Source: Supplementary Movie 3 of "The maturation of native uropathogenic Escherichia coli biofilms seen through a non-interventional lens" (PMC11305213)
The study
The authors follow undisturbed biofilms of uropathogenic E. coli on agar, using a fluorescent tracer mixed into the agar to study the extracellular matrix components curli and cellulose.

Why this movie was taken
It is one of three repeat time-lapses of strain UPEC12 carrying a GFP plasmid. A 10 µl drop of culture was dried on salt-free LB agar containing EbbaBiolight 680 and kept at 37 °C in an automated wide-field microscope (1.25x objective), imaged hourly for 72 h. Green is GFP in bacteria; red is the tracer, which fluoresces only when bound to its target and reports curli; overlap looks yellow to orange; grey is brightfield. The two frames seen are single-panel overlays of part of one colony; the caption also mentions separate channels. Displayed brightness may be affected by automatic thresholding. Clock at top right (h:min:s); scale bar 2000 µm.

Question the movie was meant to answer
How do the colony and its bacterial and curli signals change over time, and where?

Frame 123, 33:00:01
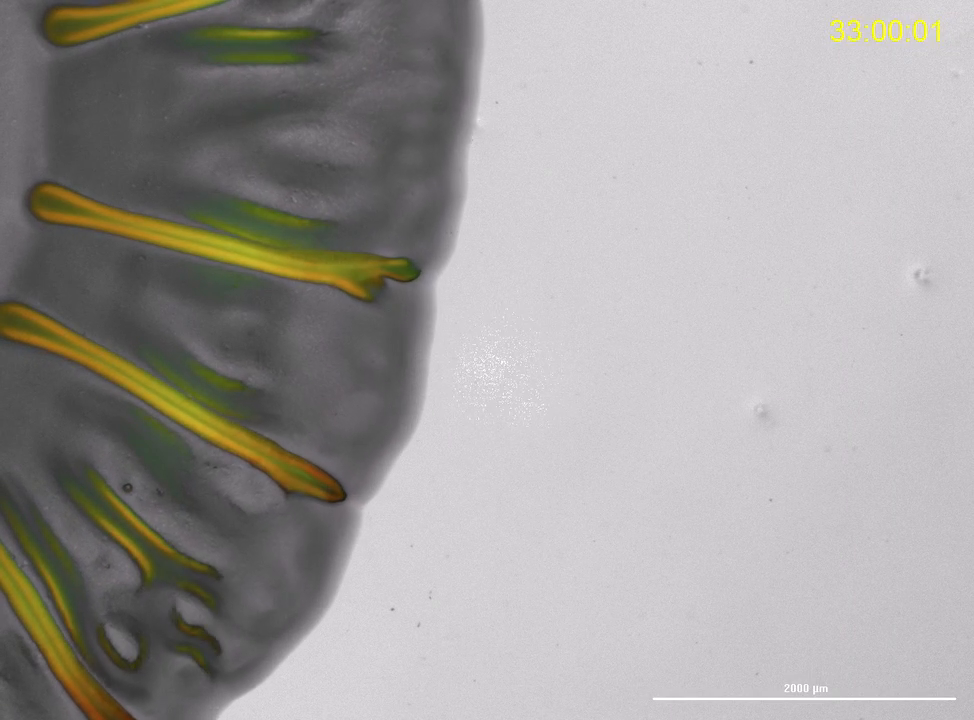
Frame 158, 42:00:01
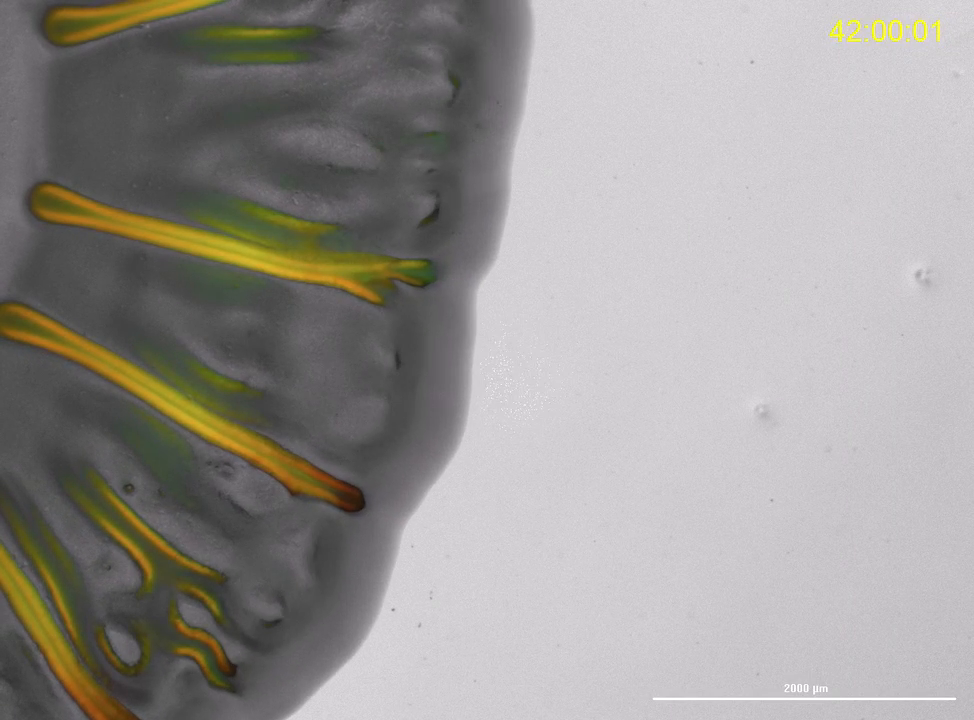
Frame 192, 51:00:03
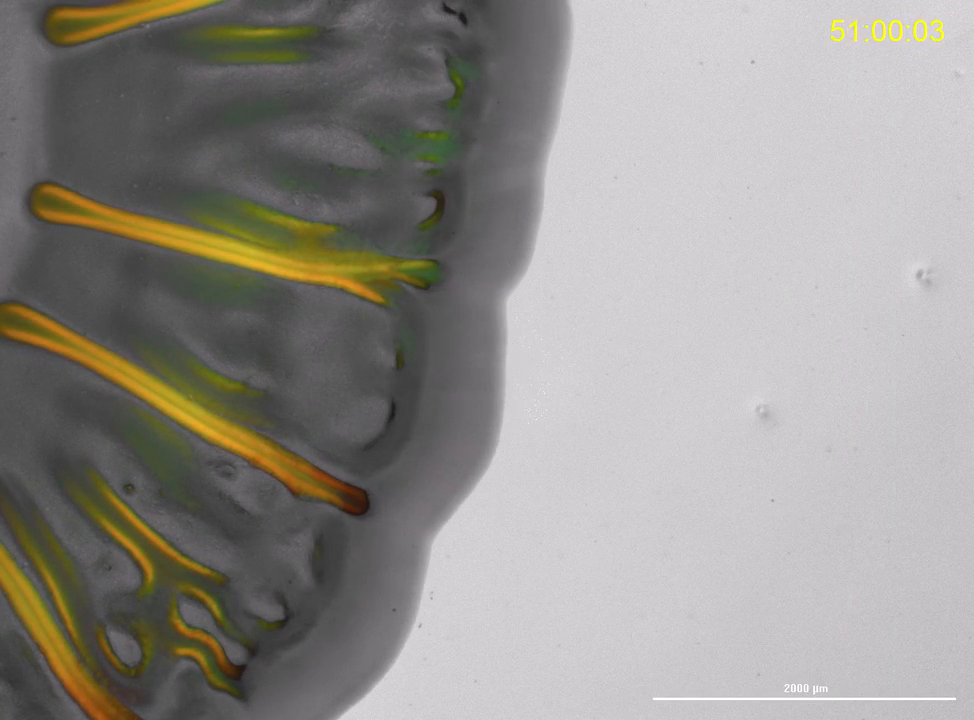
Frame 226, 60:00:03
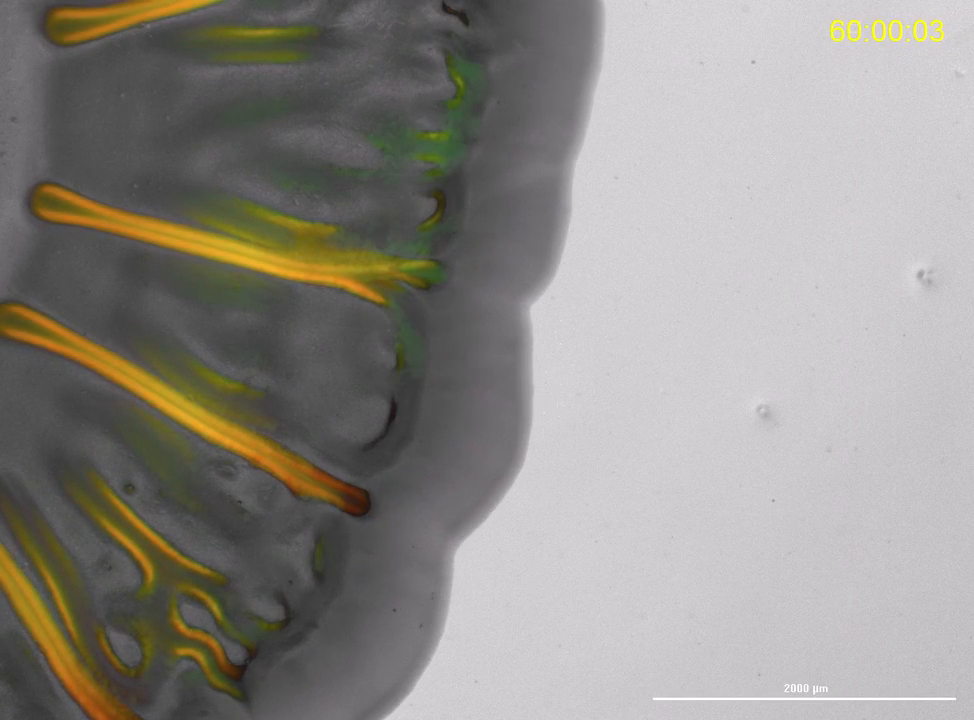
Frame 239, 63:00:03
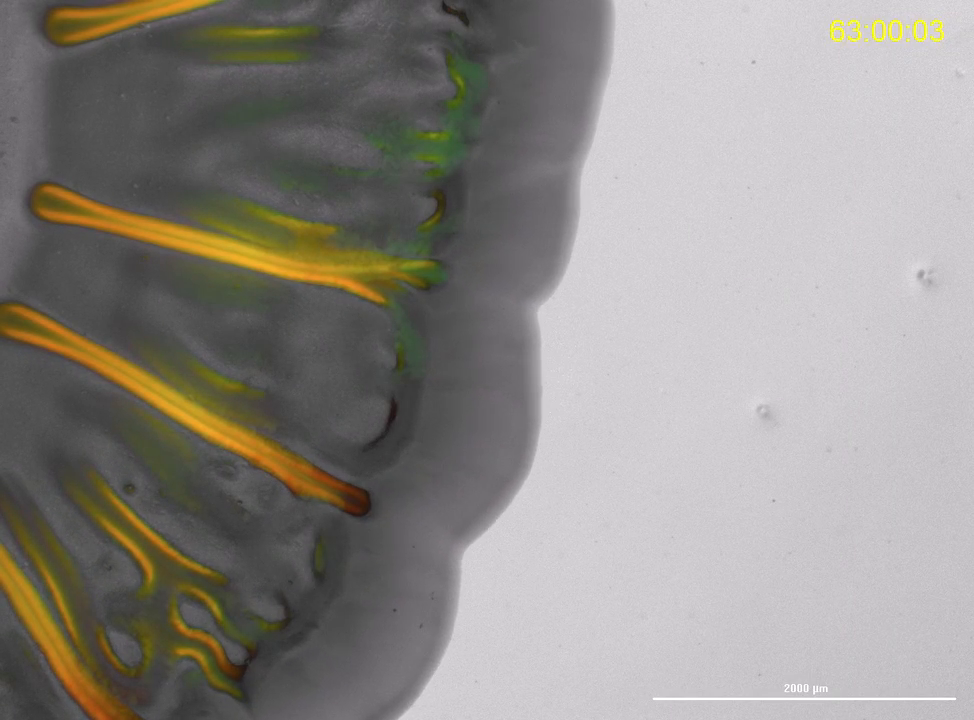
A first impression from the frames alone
A fold tip becomes curli-rich and GFP-poor as it separates from the growing edge. Seen in frames: up to frame 100 this tip meets the margin with a GFP-edged angular end. By frame 108 it is rounded and browner, and it later becomes dark and curli-weighted while the shaft keeps both signals. Extra optical thickness alone should raise both signals, so it does not explain low GFP. Inference: cells there may be dead, oxygen-starved (GFP needs oxygen to mature), plasmid-free, or sparse within persistent matrix. The dark tip might also absorb GFP light more strongly than far-red light.

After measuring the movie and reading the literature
Some ridge ends are built with little GFP
In wrinkled colonies of a urinary E. coli strain, some ridges finish in a stretch that carries the matrix stain but little green fluorescence from the start, possibly because cells that had lost the plasmid with the green gene built it, which nobody has tested.

What is untested comes first: no file shows whether these cells kept the plasmid, lived or were sparse, and the overlays hold no usable GFP signal in the outer zone.

What is seen: the named fold does end in a dark, red-weighted piece. The green share of its last 20 pixels falls from 0.46 at frame 93 to 0.27 from frame 156, while the neighbouring tip stays at 0.51-0.55. Pixels with matched red and brightfield darkness are 2.5 times greener.

The first reader's story needs correcting. No place loses GFP: each position keeps its green value once formed. The dark piece is new fold, added after about frame 108-117. It is not curli-rich in absolute display terms, with red 69 against 183 in the shaft.

Across three movies, 4 of 7 traced folds end GFP-poor: 1 of 2 here, 3 of 3 in mmc3, 0 of 2 in mmc2, where a separate cluster is GFP-poor early and partly recovers. In mmc3 the ends are already GFP-poor while touching the margin, so detachment is not required; near-saturated red and the display floor exaggerate that movie.

A possible cause comes from still figures. The colony in Fig. 3A appears to be this one. Its GFP panel shows black wedges in an outer zone that is continuous in the overlay. In the zoomed quarter 2 of 2 red-ended folds stop at black wedges and 2 of 2 green-ended folds enter green fans. Fig. 4A, mmc2's colony, also has 2 of 2 green ends at green fans, but its red cluster touches both a wedge and a fan and one red spot lies at no wedge. Elsewhere on the Fig. 3A ring some red ends adjoin green. The match is by eye.

The inference is that GFP-negative cells, probably plasmid-free, helped build these ends (40%). PMC6884583 shows plasmid-free E. coli dominating colony-biofilm edges under protection from ampicillin. Against it, the green share falls gradually rather than in a step. Low GFP synthesis in slow-growing matrix cells remains a strong rival (30%; PMC6119863), then ridge geometry or absorption (20%), display alone (5%) and oxygen lack or death (5%).

The paper displays these ends and wedges without discussing them in the text read, attributing uneven GFP to thresholding. Plasmid loss at edges is known; only its possible trace in ridge ends would be new. Plating tips and dark lobes with and without ampicillin would decide.

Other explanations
1. Physiology, about 30%: matrix-making cells in slow growth synthesise little GFP. For: gradual fall of the green share; growth and matrix programmes are separated in E. coli macrocolonies (PMC6119863); pFPV25.1 is recalled to use a ribosomal promoter (memory, not verified). Against: a neighbouring fold end added over the same hours stays green; does not alone explain GFP-black growing wedges.
2. Geometry and optics, about 20%: curli coats the air side with GFP cells beneath (source text, Figs 6-7), so a tall, steep or out-of-focus end could hide or absorb GFP. For: tip is dark in the blue value (13); 2-photon surfaces rise steeply at outer ends. Against: pixels matched in red and blue are 2.5 times greener, though blue is a composite and an imperfect proxy.
3. Display threshold alone, about 5%: it exaggerates, since overlays omit dim GFP. Against: in the main movie dim areas look greener, and the separate GFP panel also ends the fold short. In mmc3 zero green at the tip is not proof of no GFP.
4. Oxygen lack or death after GFP was made, about 5%: against, G at fixed positions does not fall. Tip cells grown without oxygen from the start are not excluded.

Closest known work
PMC6884583 (opened, passages): E. coli colony biofilms with a beta-lactamase plasmid; plasmid-free cells are protected from ampicillin, plasmids are lost by segregation, and plasmid-free cells increasingly dominate the biofilm edge. Same: the proposed cause. Differs: plasmid-free strain was mixed in for imaging, no curli, no folds, no long time-lapse. Nearest paper.
PMC6119863 (opened, passages): ribosomal-promoter GFP and matrix occupy different strata in E. coli macrocolonies. Supports rival 1; no fold tips.
PMC8605384 (opened, passages): same tracer in Salmonella and UPEC12; dead cells not localised; no GFP-poor fold ends in what was read.
PMC11305213: source, opened.
PMC6037777, PMC10212085: title and opening only (oxygen limits of GFP; bimodal curli).
Left as new: only that some curli-stained fold ends are formed GFP-poor, and their possible adjacency to GFP-dark sectors. Not found in 10 searches.

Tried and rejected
Rejected: GFP loss or bleaching at a place; absolute curli enrichment; hue artefact of dim pixels (upper tip as positive control); detachment as a requirement; time alone (neighbouring ends differ).
Came out against my reading: step test for a lineage boundary showed a gradual fall; mmc2 cluster recovers and is ambiguous by position; some ring folds break the wedge rule.
Failed or not possible: stretching outer-zone GFP in the overlays (nothing usable); supplement figure pages; raw single-channel movies absent. A straight first profile missed part of the curved fold and was replaced.

